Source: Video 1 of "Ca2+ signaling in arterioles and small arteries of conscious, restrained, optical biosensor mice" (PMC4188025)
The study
The authors use two-photon microscopy to measure calcium in the smooth muscle of ear arterioles in living mice that are awake, with head and body restrained, and compare this with anaesthesia and with block of autonomic ganglia. Blood pressure is followed by telemetry.

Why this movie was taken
It goes with the paper's example recording of calcium and diameter in one ear arteriole of a conscious, restrained mouse. The mouse expresses exMLCK, a FRET-based (CFP/YFP) calcium sensor, only in smooth muscle. Colour shows calcium calculated from the FRET ratio, not raw brightness; the colour bar runs from dark/blue through green and red to yellow, with no numbers printed (the matching figure uses 0-1.5 µM). It is a single panel. The five yellow dots are probably the five measurement regions used in the figure. The printed clock runs from 0.0 to 47.4 s over 180 frames, about 0.26 s apart. Scale bar labelled 20 µm.

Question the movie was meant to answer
Do smooth muscle calcium and the position of the arteriole wall change over time in an awake mouse, and if so, where and how are they related in time?

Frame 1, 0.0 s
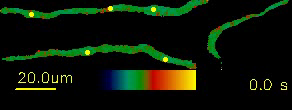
This is an ear arteriole in an awake mouse, cut lengthwise by the optical section, so its smooth muscle appears as two thin walls either side of an unlabelled lumen roughly 16-21 µm across, widest toward the branch. The curved third segment probably belongs to the wall at a branch point, where the vessel splits around it. Smooth muscle cells wrap around such vessels, so each wall strip is a row of cells cut across. Endothelium, blood and nerves carry no sensor and stay invisible.

In arterioles generally, sympathetic nerves release noradrenaline and ATP, and pressure depolarises the muscle. Calcium then enters or leaves stores, binds calmodulin and activates myosin light chain kinase; the cells shorten and the lumen narrows. exMLCK reports this calcium through its FRET ratio. The recording tests whether calcium fluctuates in the conscious animal and whether the walls move with it.

At this moment calcium is low to intermediate and nearly uniform along all segments, about 0.6 µM if the figure's scale applies. Scattered higher pixels, often at wall edges, are more likely ratio noise than local calcium events. The lumen is open, with no sign of a coordinated calcium rise, though one frame cannot reveal how much resting tone the muscle holds.

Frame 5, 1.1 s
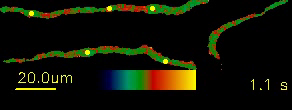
The smooth muscle is beginning a calcium rise that reaches all three wall segments within about a second, while the vessel has only just stopped dilating. Higher calcium appears by about 0.5 s in short stretches of the wall with three measurement points (the three-point wall), the facing wall and the straight part of the branch wall, then spreads and intensifies. By 1.1 s it is strongest between the two neighbouring points in the three-point wall, perhaps 0.9 µM on the figure's scale, while adjacent cells stay lower. Persistence over several frames makes this more than pixel noise.

Near-simultaneous onset in separate segments suggests a shared drive, probably sympathetic transmitter release or depolarisation spread through gap junctions. The patchiness would fit cells differing in nerve input or excitability; no clear wave travels along the wall.

The opposing walls move apart by about 1.4 µm on average until 0.8 s, as calcium starts to climb, then stop by 1.1 s. Because they move in opposite directions, this is real widening, probably the end of an earlier relaxation. Myosin phosphorylation and force development take time, so constriction should lag calcium.

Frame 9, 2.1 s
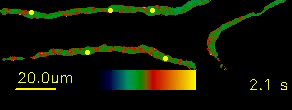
The smooth muscle's calcium rise peaks and starts to fade, and the vessel constricts along its whole visible length, having begun to narrow while calcium was still rising. Calcium is highest at about 1.3-1.6 s, near 0.9 µM on average, in both walls and the curved branch wall. Near the branch the three-point wall fades first, while the facing wall stays raised until about 1.9 s, so its cells recover slightly later. By 2.1 s calcium is partway down, with patches still raised. The straight branch wall rises less.

The inner edges of the two walls start to approach at about 1.1-1.3 s, before or at the calcium peak, and the lumen is about 1.2 µm narrower on average by 2.1 s than at 1.1 s. The narrowing is similar near the branch and well away from it, up to about 2 µm. Opposite movements argue against simple tissue drift, and the shared timing suggests that the cells are activated together.

Force therefore appears within about half a second of the calcium rise, time enough for calmodulin activation and myosin phosphorylation, and goes on building as calcium is cleared, probably by store uptake and extrusion.

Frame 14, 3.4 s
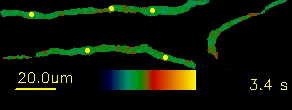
The smooth muscle clears the rest of its calcium rise as constriction reaches its maximum and then begins to ease. Calcium falls patch by patch. The three-point wall is mostly low by about 2.9 s and the branch wall settles over the same period, while a stretch of the facing wall between its two measurement points stays slightly raised until about 3.2 s. By 3.4 s all segments resemble the opening state.

The lumen is narrowest at 2.6 s, about 1.2 s after the calcium peak, when it is roughly 2.4 µm (12%) narrower than its widest. Both walls reach their innermost position at nearly the same time near the branch and away from it, so the vessel narrows as a unit. It holds close to this width for about half a second, then the walls creep apart by about 0.7 µm by 3.4 s.

Maximum narrowing with calcium already most of the way down suggests that myosin light chains stay phosphorylated, or crossbridges stay attached, until phosphatase catches up. The plateau is brief, so force decays soon after calcium.

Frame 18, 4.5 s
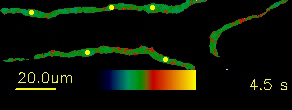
The arteriole now relaxes fully, continuing the widening that began as calcium reached its floor, and a new calcium rise is starting before the relaxation ends. Both walls move outward together along the visible length, and the lumen widens by about 2 µm between 3.4 and 4.5 s, to about the width it had before the constriction. Because the walls move apart, this is not simple tissue drift.

Myosin phosphatase is probably dephosphorylating the light chains, so attached crossbridges decline and blood pressure pushes the muscle outward.

Calcium stays near its opening level until about 4.0 s. It then rises in the straight part of the branch wall at 4.2 s, and by 4.5 s in the facing wall between its measurement points and at its bend. The three-point wall barely responds. The rise is weak and brief so far, but it would fit another burst of sympathetic drive or an intrinsic oscillation.

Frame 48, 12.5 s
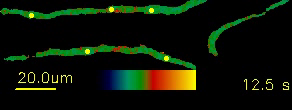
The smooth muscle has fired two more full calcium transients since 4.5 s, each followed by constriction, so this now looks like an oscillation (vasomotion). The rise starting at 4.5 s became a transient as large as the first, peaking at about 5.7 s throughout the vessel; the lumen narrowed by about 3 µm by 7.1 s and then reopened to its widest at 9.3 s.

Calcium rises again from about 9.0 s, in the straight branch wall and at the bend of the facing wall, both early sites before, while the vessel is still widening. It peaks near 10.2 s in nearly all segments, about 0.9 µM. Such synchrony fits a sympathetic burst, or depolarisation shared through gap junctions; the early patches may be more excitable or more densely innervated cells.

Narrowing has already begun by 9.8 s, during the calcium upstroke, and about a third of it is complete at the peak. It continues as calcium falls, reaching about 3.3 µm at 11.9 s, when calcium is mostly low. By 12.5 s the walls are moving apart again, about 1 µm wider, with only patches raised.

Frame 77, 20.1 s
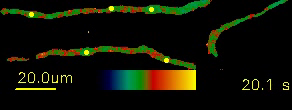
The arteriole keeps cycling and is again constricting just after a calcium peak. Another complete transient peaked at about 14.75 s and the next at 19.45 s, so with the one at 10.2 s the period is about 4.6 s.

In the first of these the lumen is widest at 14.0 s and narrowest at about 16.2 s. As calcium reaches its floor the walls begin to spread from about 16.7 s and have widened by nearly 3 µm by 18.8 s, probably as myosin light chains are dephosphorylated and blood pressure stretches the muscle. Calcium rises during this widening, first weakly in the straight branch wall (about 18.0 s), then in the facing wall (18.5 s), then strongly along the three-point wall (18.8-19.1 s). Constriction starts by 19.1 s, before the calcium peak, and by 20.1 s the vessel is about 2.3 µm narrower as calcium falls. Force therefore begins on the calcium upstroke here too.

The recurring early sites suggest more excitable or better innervated cells recruiting the rest. Sympathetic bursts and an intrinsic oscillator both remain possible.

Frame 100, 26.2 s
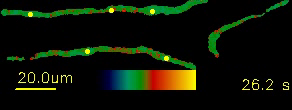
The arteriole completes another full calcium-contraction cycle and by 26.2 s is already reopening. At 21.7 s calcium is low and the walls are moving apart from their narrowest (about 21.2 s); they spread by about 3 µm, to their widest at 23.0 s, as the next rise begins.

Faint early patches appear in the straight branch wall and three-point wall at 22.8 s. By 23.3 s the three-point wall between its two neighbouring measurement points and the middle of the facing wall are clearly raised, and nearly all segments are high at 23.8 s, the peak. The three-point wall therefore did not lag this time, which weakens the idea of fixed early sites recruiting the rest and favours a shared drive with variable cell-by-cell timing.

Narrowing starts by 23.3 s, before the calcium peak, but more than half of it happens as calcium falls. It reaches about 3.6 µm on average and 4.6 µm near the branch at 25.4 s, deeper than the cycle before, probably because phosphorylated myosin outlasts the calcium signal. Within the next second the lumen regains about 1 µm. The peak-to-peak interval is about 4.4 s.

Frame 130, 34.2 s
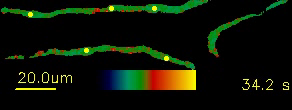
The smooth muscle keeps its calcium rhythm through a brief movement of the ear, and by 34.2 s it has again cleared most of its calcium while the vessel stays partly constricted. A full transient comes first: the lumen is widest at 27.0 s, calcium peaks throughout at about 28.2 s, and the vessel has narrowed by nearly 3 µm by 28.6 s. From 29.1 s parts of the walls drop out or shift, and from about 30.2 to 31.8 s they distort line by line and mostly leave the optical section. That fits the awake animal moving, not contraction, so diameter is unreliable from 29.1 s until about 32.8 s.

Calcium then rises in all segments as the walls return and peaks at about 32.1 s. This comes about 3.9 s after the previous peak, close to one ordinary cycle, so the movement need not have triggered it, though arousal-linked sympathetic firing may contribute. When the walls can be read again the lumen is already narrow, about 18 µm at 32.8 s, and it stays within about 0.7 µm of that to 34.2 s as calcium falls. The depth of this constriction cannot be measured, because its widest phase fell within the movement.

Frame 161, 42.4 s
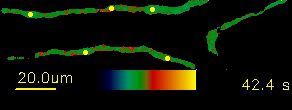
The arteriole has kept cycling after the ear movement, completing two full cycles, and at 42.4 s it is in almost the same state as at 34.2 s: calcium mostly low, walls drawn in and just starting to spread. After 34.2 s the vessel widens to about 21 µm at 35.5 s. Calcium peaks in all segments at about 36.4 s, and the lumen narrows by about 2.8 µm by 37.6-37.9 s, while calcium stays raised mainly in the facing wall's middle and part of the three-point wall. The walls then separate by about 2 µm by 39.5-40 s.

Calcium climbs throughout the vessel from about 39.2 s and peaks near 40.5 s, 4.1 s after the previous peak. Narrowing again begins just before the peak and continues as calcium falls, reaching about 2 µm at both ends of the measured length by 41.9 s. Both constrictions are comparable with those before the movement, so contractile output was not lastingly weakened.

The branch wall clears by about 41.3-41.6 s, while the facing wall's middle stays raised longest. Its cells may remove calcium more slowly or receive longer drive.

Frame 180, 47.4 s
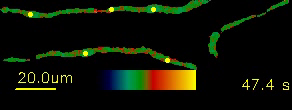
The arteriole completes one more calcium-contraction cycle and is relaxing again as the recording ends. The constricted walls spread by about 2.5-3 µm, to their widest at 43.7 s. Calcium then rises, slightly earlier in the branch wall than in most other segments, which partly revives the idea of favoured early sites. Nearly all segments are high at 44.8 s, about 4.2 s after the previous peak, by when the vessel has already lost over a third of that width.

Narrowing continues as calcium falls, reaching about 3 µm at 45.8-46.1 s. The branch wall clears early and the facing wall's middle stays raised longer, as before. By 47.4 s the walls have moved apart by about 1.5 µm, probably because phosphatase has reduced myosin phosphorylation and pressure stretches the muscle. Scattered raised patches are too weak to call a new rise.

So calcium and wall position oscillate together in this awake mouse: narrowing starts during the calcium upstroke and is deepest a little over a second after the calcium peak. Rhythmic sympathetic drive is plausible, but this movie alone cannot separate it from an intrinsic oscillator; ganglionic block tests that.

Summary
Smooth muscle in this ear arteriole of an awake mouse drove rhythmic vasomotion. It fired eleven calcium transients in 47 s, one every 4.3 s on average (about 0.23 Hz; intervals 3.9-4.7 s), with an inward stroke after each readable one. Calcium rose nearly together along the vessel, from about 0.6 to 0.9 µM if the figure's scale applies, peaking near 1.5, 5.7, 10.2, 14.8, 19.5, 23.8, 28.2, 32.1, 36.4, 40.5 and 44.8 s. The opposing walls then drew together by about 2-3.6 µm on average (10-17% of the lumen), stayed in for about half a second to a second as calcium reached its floor, and spread again before or during the next rise. The ear's movement from about 29 to 32.6 s made diameter unreliable, but the calcium rhythm continued.

Known smooth muscle mechanisms fit this: calcium-calmodulin activates myosin light chain kinase, phosphorylated myosin outlasts the calcium signal, and phosphatase plus blood pressure reopen the vessel. Sympathetic bursts or a coupled intrinsic oscillator probably set the rhythm; nerves, voltage and phosphorylation were not visible. In femoral arteries of anaesthetised exMLCK mice, ganglionic block removed about 90% of tone (PMC3680395), which makes sympathetic drive plausible. Brain arterioles in mice oscillate at about 0.1 Hz, attributed to a myogenic mechanism (PMC10942987), so an intrinsic rhythm is possible too.

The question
Yes: calcium and wall position both oscillate. Calcium rises along nearly all the visible wall, with patchy timing but no consistent travelling wave; the walls narrow in phase along the measured length, as strongly away from the branch as beside it. Calcium starts to rise while the vessel is still widening. The lumen is widest about 0.8 s before the calcium peak, begins to narrow during the calcium upstroke, is roughly half narrowed just after the peak, and is narrowest about 1.2-1.4 s after it. Good examples are 0.5-2.6, 9.0-11.9, 22.8-25.4 and 43.7-46.1 s, and the kymograph shows the same order at one site on the facing wall.

The movie answers clearly for this vessel, except during ear movement. It answers only partly how tightly local calcium sets local diameter, since all segments cycle almost together. It cannot identify the cause.

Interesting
1. Calcium starts to rise before the wall reaches its widest position (18.0-18.8, 39.2-40.0 s). Stretch-activated channels might help trigger each cycle, or a shared drive might simply arrive at that phase. The timing is fairly certain, the cause is not. Test by clamping pressure in an isolated vessel, or by blocking stretch-activated channels.

2. The middle of the facing wall often keeps raised calcium longest, most clearly after about 19 s, while the branch wall and the three-point wall beside the branch clear early. These cells may have slower calcium removal or denser innervation. I am moderately sure of the pattern, though thin walls give noisy ratios. Test by mapping nerve varicosities and blocking SERCA.

3. The transient after the ear movement came about 3.9 s after the previous one, the shortest interval in the recording, but only about 0.4 s below average and close to another of 4.1 s. Arousal might have advanced the rhythm slightly, or the movement might have had no effect. Confidence is low: there is one event. Test with repeated brief stimuli while recording sympathetic activity, with and without adrenergic and purinergic block.

